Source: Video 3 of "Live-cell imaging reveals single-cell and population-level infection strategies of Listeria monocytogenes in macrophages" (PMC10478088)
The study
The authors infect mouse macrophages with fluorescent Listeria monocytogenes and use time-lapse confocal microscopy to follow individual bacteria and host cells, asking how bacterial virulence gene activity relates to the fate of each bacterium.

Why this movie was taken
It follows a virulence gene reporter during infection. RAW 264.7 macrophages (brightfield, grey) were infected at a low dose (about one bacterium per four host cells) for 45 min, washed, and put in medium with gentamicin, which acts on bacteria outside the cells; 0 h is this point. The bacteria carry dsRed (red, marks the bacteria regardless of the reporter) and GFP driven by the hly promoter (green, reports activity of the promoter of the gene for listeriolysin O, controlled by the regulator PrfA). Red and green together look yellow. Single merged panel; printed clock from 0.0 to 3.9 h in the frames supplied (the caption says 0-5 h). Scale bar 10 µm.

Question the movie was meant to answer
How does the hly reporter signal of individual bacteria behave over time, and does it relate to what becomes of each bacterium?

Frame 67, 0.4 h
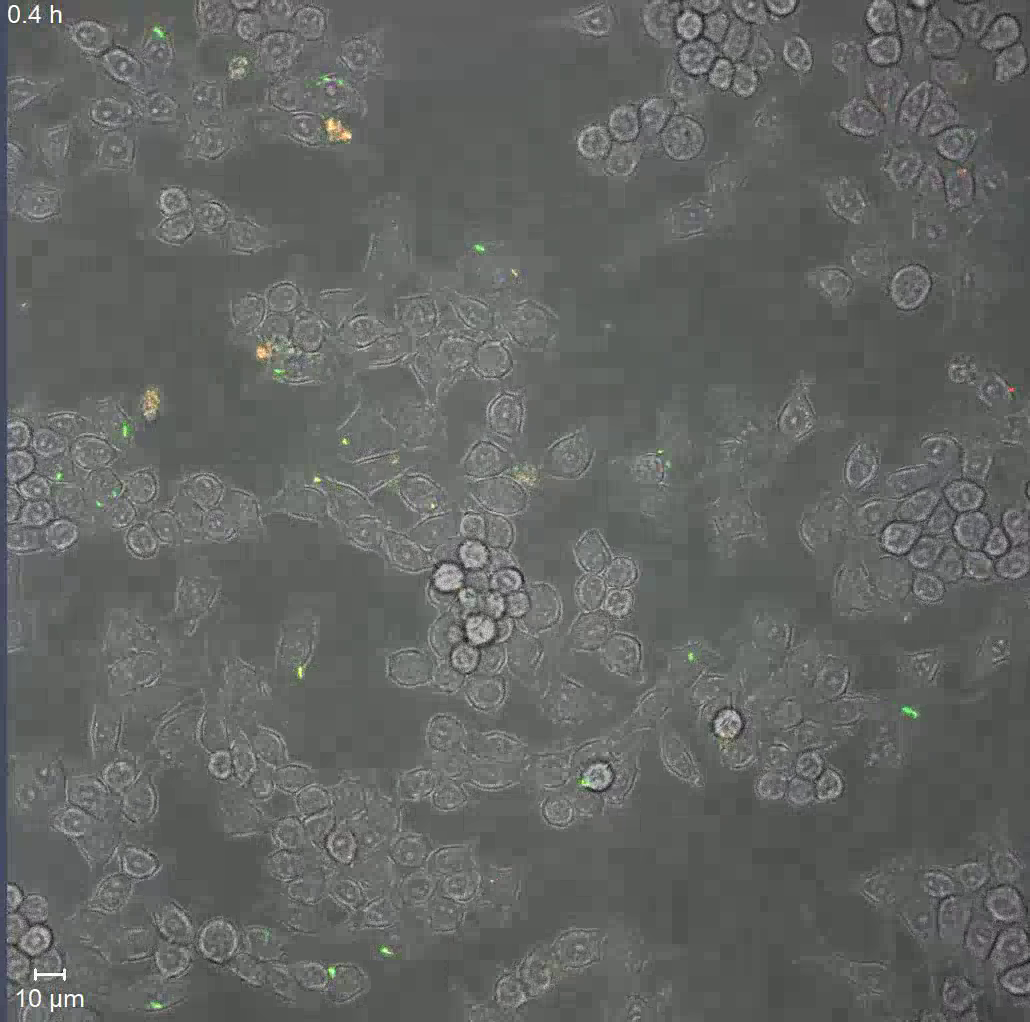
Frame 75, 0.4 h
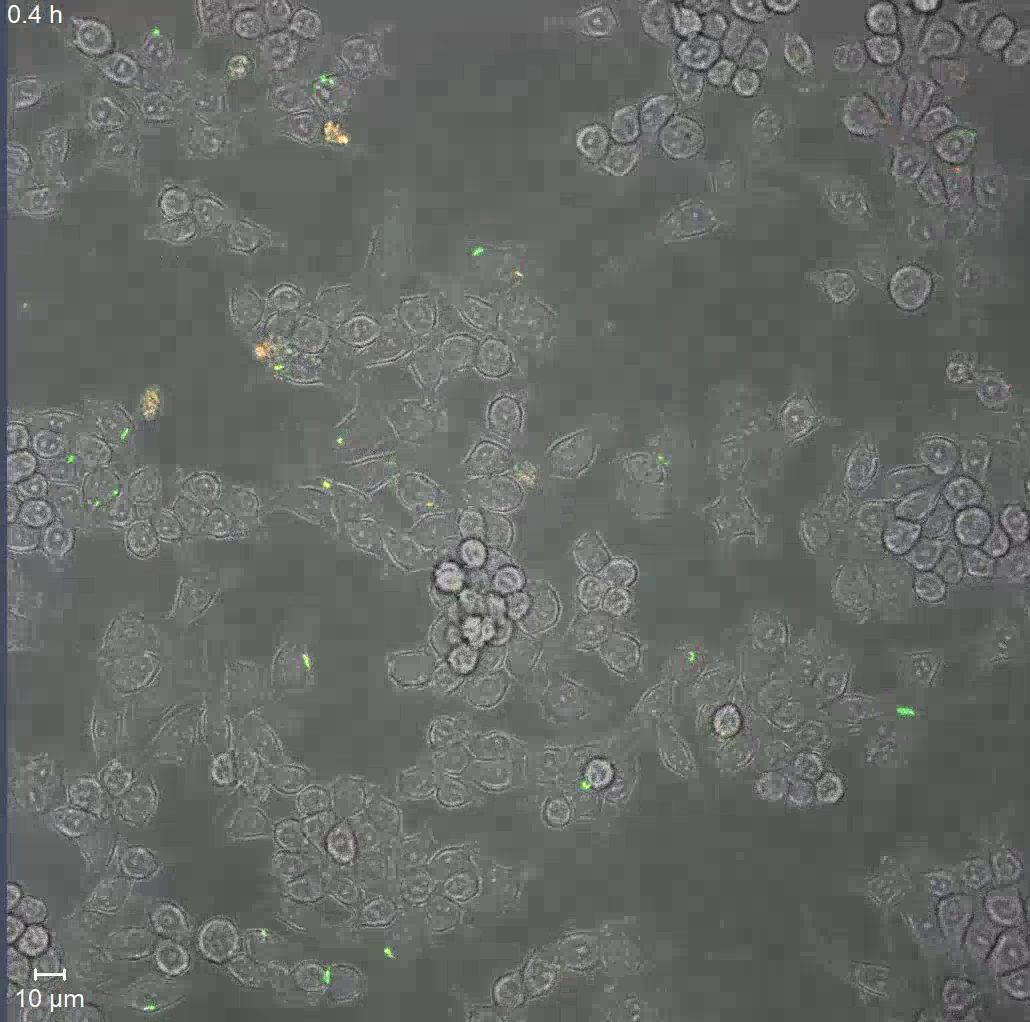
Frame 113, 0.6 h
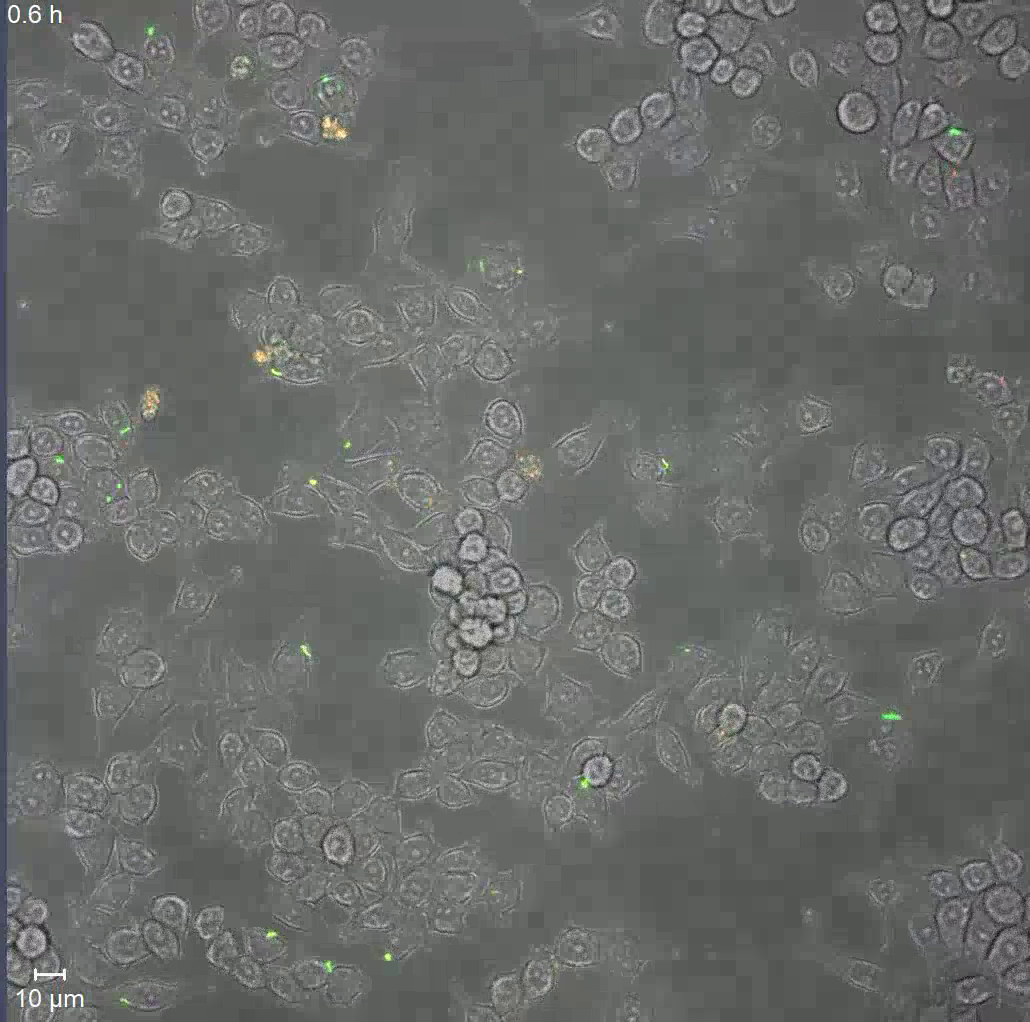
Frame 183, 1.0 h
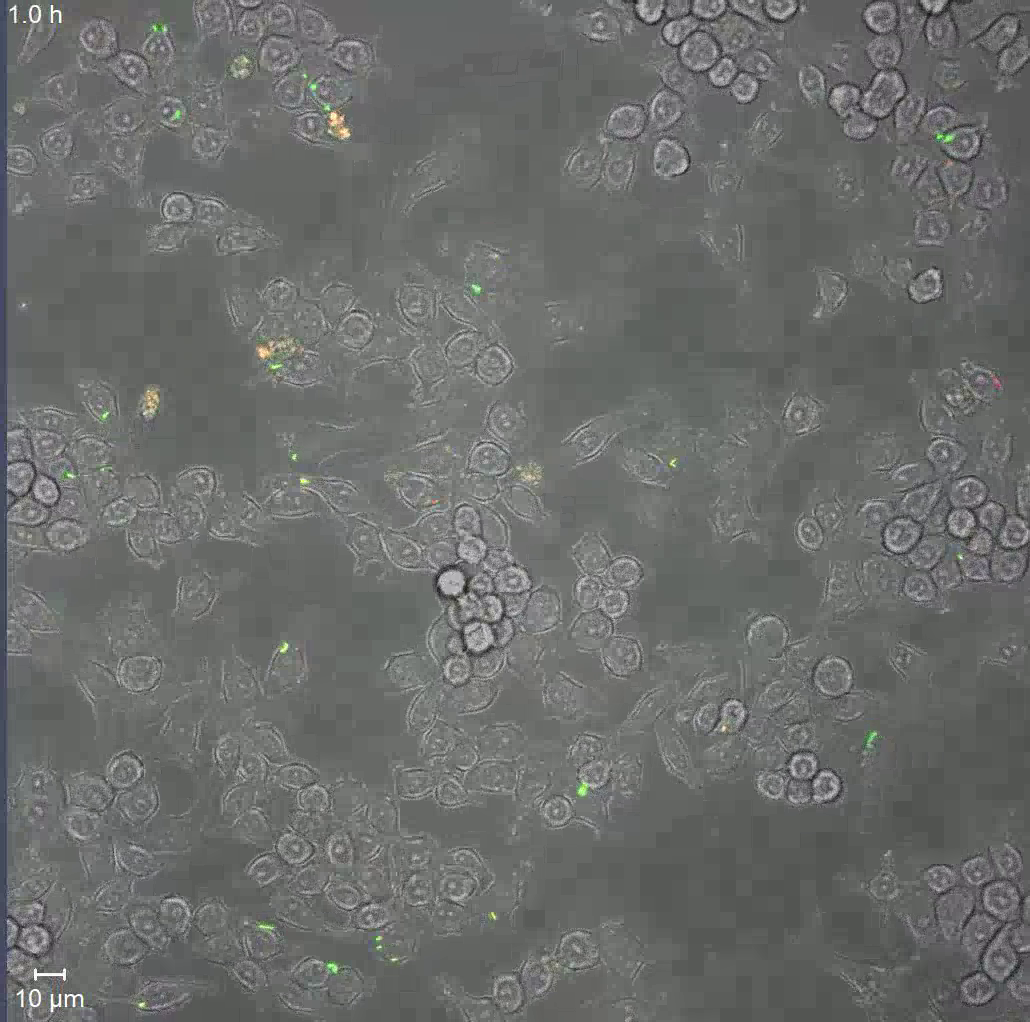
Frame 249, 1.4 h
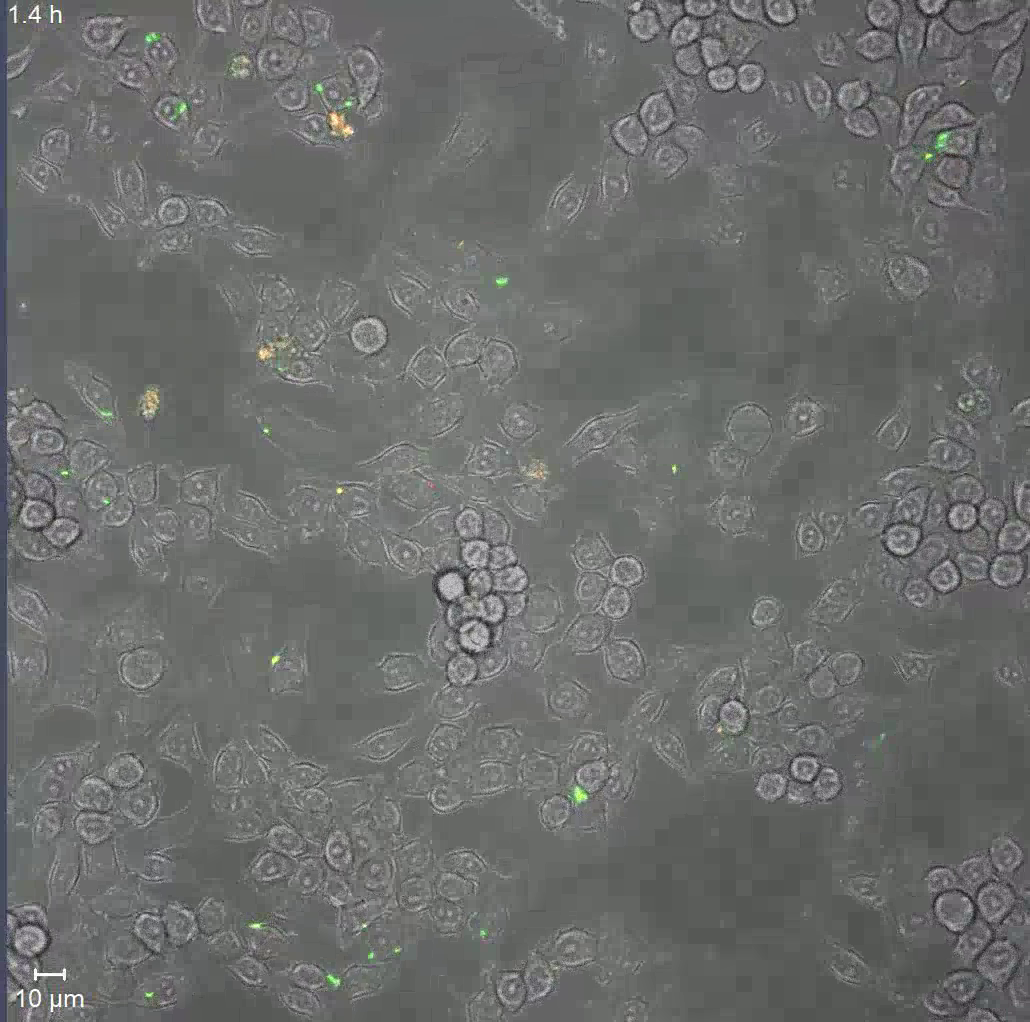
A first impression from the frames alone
One bacterium loses hly-driven GFP while dsRed persists, without growing. Seen: a rod with both signals becomes dsRed-dominant between about 0.5 and 1.1 h, then reappears intermittently as a single dsRed spot to about 2.3-2.5 h. Selective loss of one channel argues against simple defocus. Established: GFP is usually stable, so promoter shutdown alone should not clear it this fast from a bacterium that is not dividing, whereas GFP is more acid-sensitive than dsRed. Inference: this may mark acidification of the phagosome or of the bacterium itself, so the reporter could be acting as an accidental pH or damage sensor.

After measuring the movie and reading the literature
One trapped bacterium fades from yellow to red
One Listeria out of 20 red-and-green objects followed in this movie loses its green virulence-reporter signal within about 40 minutes while its red marker lasts over an hour longer; the source paper already plots a bacterium like this, and whether the cause is acid, damage or simple gene shutdown is untested.

The event is real, in one bacterium. Of 20 red-and-green objects tracked in the movie, one makes a full switch. Over an oval macrophage just above the central clump, a single rod starts with green stronger than red. Its green-to-red ratio stays near 1.3-1.6 until about 0.55 h, drops to 0.8, then to 0.26 at about 1.1 h and 0.05 by 1.2-1.45 h. Red falls far less, by about a quarter at 1.1 h and half by 2 h, and is seen intermittently until about 2.5 h. No division is seen.

Simple defocus does not explain it: among frames with equally bright red, green still falls about tenfold. Bleaching does not either, because other objects in the field hold their ratio for up to 3.9 h. A swap of two bacteria is unlikely, since the rod passes through orange over many frames, but short gaps and one jump leave a small opening.

The cause is untested. There is no pH, lysosome, oxidant or viability marker. A stable protein should not vanish this fast from a cell that is not dividing (established knowledge), and red eventually fades as well, so damage, oxidation or acidification of the bacterium is my best reading, at about 58%; acid in particular is only one member of that family. Promoter shutdown with turnover stays possible, about 25%.

Video 4 offered an indirect test, because its green bacteria make GFP constitutively. More green than red tracks are lost by 1.75 h (19 of 48 against 3 of 31, p=0.004), but with starting brightness matched the difference is not significant (p=0.07-0.29). It therefore does not settle the matter. Also against a phagosome reading, a green rod with no obvious host cell around it fades in the main movie. In Video 2, 0 of 12 tracks switch, though most start red.

The finding is not new. Figure 2A of the source paper shows a non-replicating Phly-GFP bacterium, yellow at 0 and 1 h and red at 2 h; Figure 2B plots its GFP falling from about 108 to 17 units between 50 and 90 min. The text says only that such cells have lower PrfA activity, and elsewhere attributes disappearing bacteria to probable phagosome killing. The mechanism also has precedent: dim GFP in Listeria in acidified macrophage compartments was read as quenched (PMC8746789), and two-colour S. aureus uses GFP loss with a persisting second label to score killing (PMC9900177). Against a general rule, many Listeria in lysosome-like vacuoles keep GFP (PMC5708623).

What remains is a caution, not a result: low reporter signal in a non-growing bacterium may reflect damage rather than gene regulation. An acid-stable green protein, bafilomycin and a viability dye would decide.

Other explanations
1) hly promoter shutdown plus ordinary or accelerated GFP turnover in a living bacterium (the literal reporter reading): about 25%. For: it is the paper's intended readout; the brightness-matched Video 4 comparison does not exclude it. Against: no division for dilution and about 40 min loss. It can coexist with destruction. 2) Identity swap: about 7%. For: short gaps, one 16 px jump. Against: many intermediate orange frames, no second object beside it. 3) Defocus with display threshold and compression: about 5%. For: intermittent detection, lossy chroma, red dims too. Against: green is about a tenth at matched red, and green began brighter. 4) Photobleaching: about 2%. Against: neighbours keep G/R for up to 3.9 h. 5) Gentamicin killing or leakage outside a host cell: about 3%. For: internalisation is unstained and an apparently free green rod also fades. Against: the target moves over and with a macrophage.

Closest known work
Nearest: PMC10478088 (source, opened): Fig 2A-B shows the same yellow-to-red loss in a non-replicating Phly-GFP bacterium, without the acid or damage reading. PMC8746789 (opened): Listeria in macrophages; dim GFP together with LysoTracker is read as 'quenched GFP signal' in acidified compartments; differs in snapshots, a PrfA inhibitor and no red partner. PMC9900177 (opened): S. aureus with GFP plus stable ATTO647N; neutrophils quench GFP oxidant-dependently while the second label persists, and GFP loss matches killing; differs in organism, host cell and oxidant rather than acid. PMC5708623 (opened): Listeria in lysosome-like vacuoles of epithelial cells keep GFP in many cases, which speaks against acid always removing it. Left as new: nothing observational; only the untested caution about reading Fig 2C.

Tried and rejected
Field-wide bleaching (rejected). Further full switches: none in 19 other main-movie tracks or 12 Video 2 tracks. Partial cases in the same direction, not counted: main (63,459) G/R 4.13 to 1.90; Video 2 (915,54) 0.47 to 0.24. Several objects go the other way (main 1.54 to 2.50, 2.12 to 5.53). Other red-only tracks in the main movie were short, or red or at the edge when first seen; their earlier colour was not followed. Video 4 persistence: the first count (53% of 59 green, 83% of 35 red tracked, p=0.004) included merged tracks; it survives removing them (p=0.004-0.034) but not brightness matching (p=0.07-0.29), so my earlier claim that GFP loss is promoter-independent is withdrawn. Six of eight searches gave nothing close; checks gave leads.

